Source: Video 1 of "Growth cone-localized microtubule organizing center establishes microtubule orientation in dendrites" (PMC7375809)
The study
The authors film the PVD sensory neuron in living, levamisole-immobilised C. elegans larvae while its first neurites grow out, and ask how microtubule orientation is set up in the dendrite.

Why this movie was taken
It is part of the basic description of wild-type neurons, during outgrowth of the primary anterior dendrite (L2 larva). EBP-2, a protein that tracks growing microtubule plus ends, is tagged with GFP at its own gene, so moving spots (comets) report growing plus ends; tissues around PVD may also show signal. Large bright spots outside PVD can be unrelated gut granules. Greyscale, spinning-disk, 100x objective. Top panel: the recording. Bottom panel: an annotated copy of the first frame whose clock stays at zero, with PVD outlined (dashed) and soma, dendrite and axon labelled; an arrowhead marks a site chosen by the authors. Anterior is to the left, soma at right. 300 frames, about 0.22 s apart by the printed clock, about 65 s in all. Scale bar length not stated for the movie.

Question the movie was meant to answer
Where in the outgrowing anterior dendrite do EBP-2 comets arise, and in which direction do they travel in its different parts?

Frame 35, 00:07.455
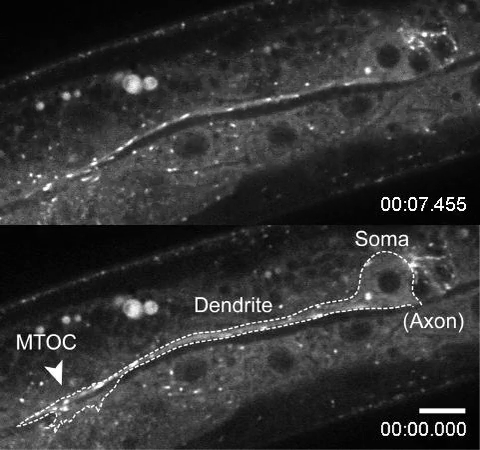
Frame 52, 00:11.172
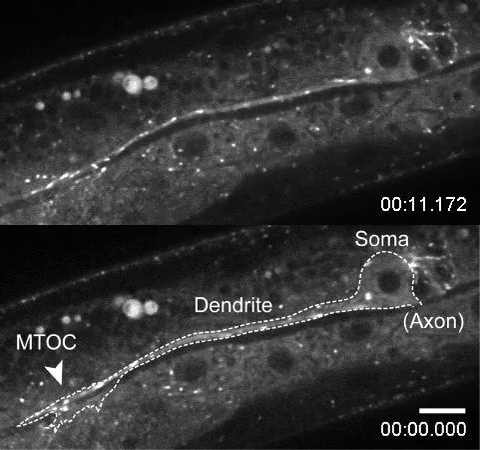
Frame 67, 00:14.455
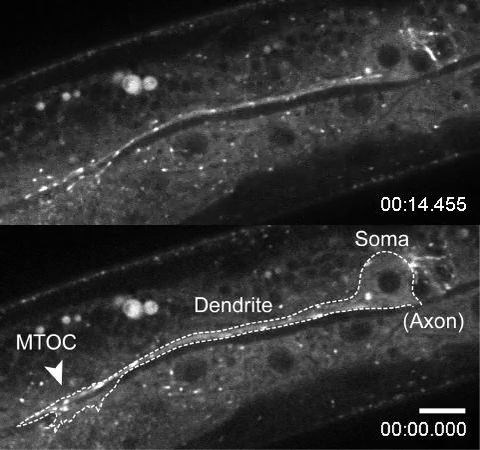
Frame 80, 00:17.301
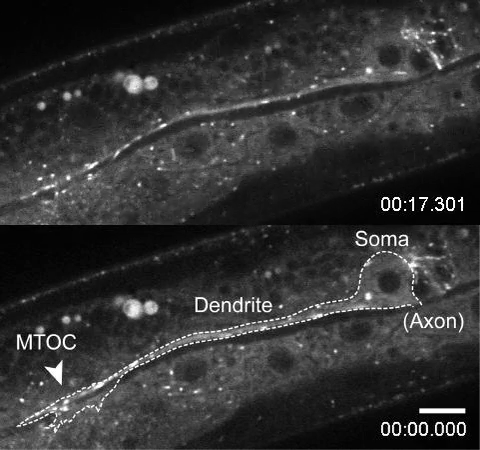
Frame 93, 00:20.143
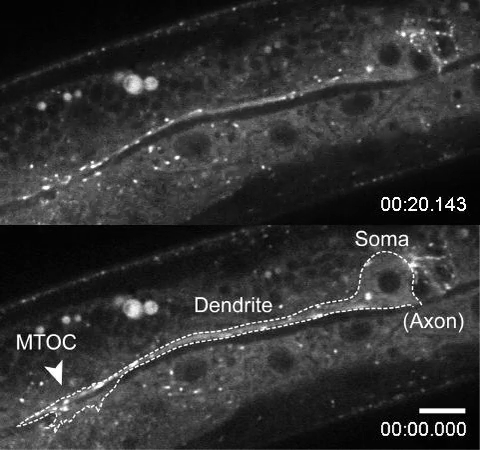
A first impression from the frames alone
One EBP-2 cluster splits into a tipward and a somaward comet, behind the dendrite tip rather than at the soma. At about 8 s the bright cluster stretches and divides. One comet goes toward the tip and the other crosses the distal shaft toward the soma. For the rest of the movie, comets beyond this zone go tipward and comets between it and the bend go almost only somaward. A neuron usually inherits microtubules from its soma, so a source inside the growing dendrite would set minus-end-out polarity during extension. Inference: a local nucleation site. The birth itself is hidden by crowding, so passing ends or regrowth remain possible.

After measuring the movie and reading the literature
Microtubules grow both ways from the dendrite's growth cone
In one growing worm dendrite, microtubule tips travel toward the soma and toward the dendrite tip from a zone just behind the tip, as the source paper reports; the picked moment is two tipward tips converging while a somaward one emerges, not one spot splitting in two.

What cannot be tested comes first. No nucleating protein is labelled in this movie, so it cannot show that any single comet was newly nucleated. Crowding hides most births: only 1 of 21 somaward track starts in the zone is clear of other tracks.

What can be seen is that growth changes direction behind the dendrite tip. On a straightened kymograph with automatic tracking, none of 5 long tracks nearest the tip and all 26 in the shaft run somaward. Counted by frames, it is 317 tipward to 0 somaward near the tip, and 8 to 1588 in the shaft. A tracking-free measure agrees, apart from a few somaward pixels near the tip. Between lies a mixed zone about 60 px long, so the source is a region, not a point. Tipward growth reappears near the soma.

The picked event is real but was partly misread. Before about 7 s the bright cluster is two tipward comets, the rear one catching up. A somaward comet emerges at frames 32-36 and is tracked to frame 63. The tipward 'half' is the front comet, under way since frame 2, and a later blob is a third comet crossing from the shaft. Summed brightness does not rise; two comets enter and two leave. One cluster did not split.

How the somaward comet began stays open. Peak finding shows it appearing 4 px from the rear comet in one frame, but a two-spot fit draws a smooth path from one to the other. New growth beside a dying comet would give the same fit. I therefore put fresh nucleation at about 70%, regrowth at about 18% and a turned plus end at about 8%. The turn would be very sharp, and no other somaward start repeats it.

The general reading, a local organising zone, rests on other evidence. The divergence is lost in both disrupted movies opened, GIP-1 depletion and unc-116. The paper places GIP-1 at the comet origin and finds reversed polarity in about half of depleted animals. Electron microscopy shows a peak of microtubule number at the MTOC region in at least two of three cells.

The finding is the source paper's own: the text states it, Figure 1 plots it in eight animals, and its model draws it. A later study of the same neuron saw growth both ways. Only the corrected reading of one moment, in one neuron, is added.

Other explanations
1. Regrowth of a shortened minus-end-out microtubule inside the zone. For: the paper finds these switch rapidly between growth and shrinkage. EBP-2 alone cannot exclude it. About 18%.
2. The rear tipward plus end turns round and becomes the somaward comet. For: two in, two out, no mass rise; smooth two-Gaussian path, steps up to about 1.5 px/frame. Against: a fading comet beside a rising one gives the same sliding fit; a turn within about 2-4 px would be very sharp for a microtubule (established knowledge; depth not resolved); among the 21 somaward starts only 1 has a neighbouring tipward track ending within 6 frames, and that one (frame 39) is the crossing comet, so no repeat was found. About 8%.
3. One comet literally dividing. Against: two comets are resolved before. About 1%.
4. A somaward comet passing through from nearer the tip. Against: 0 somaward track-frames of 317 moving ones in arc 20-50. About 2%.
5. Tissue comet projecting onto PVD. Against: it follows the dendrite for 28 frames; tissue comets do lie nearby. About 1%.

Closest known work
Nearest opened: PMC7375809, the source (passages and all listed figures): same neuron, marker, movie and conclusion. What is left as new is only the dissection of one event.
PMC9714909 (opened, passages): same neuron and EBP-2; growth in both directions in the distal dendrite during outgrowth, from RAB-11 MTOC vesicles; differs in testing CAMSAP and NINEIN.
PMC13739272 (opened, passages): fly tip-based mechanism, cites the source model; centred on Shot.
PMC3591006 (abstract only): kinesin-1 needed for minus-end-out dendrites.
PMC12718633 (abstract opening only): polarity reversal of stable microtubules in rat neurons, a different process.
PMC7394546 (abstract only): fly plus ends turning toward the axon in the soma; turning, but not in a dendritic growth cone.
Yoong et al. 2020, cited in the source for both directions arising at one growth-cone site in fly: not opened.

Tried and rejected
Literal splitting: rejected, two comets are resolved beforehand. Later second blob as part of the event: rejected, a third comet crossing. The 4-px jump as evidence against reversal: withdrawn, because a two-Gaussian fit is smooth. Three-Gaussian fits score better in every frame tested but partly fit elongated comets, so I do not count comets from them. Track starts as birth rates: not used, 20 of 21 somaward starts are crowded. A 7x7-px intensity budget: too crowded. Apparent reversals near arc 95-105, where a ventral lobe joins the shaft: possibly projection, not pursued.

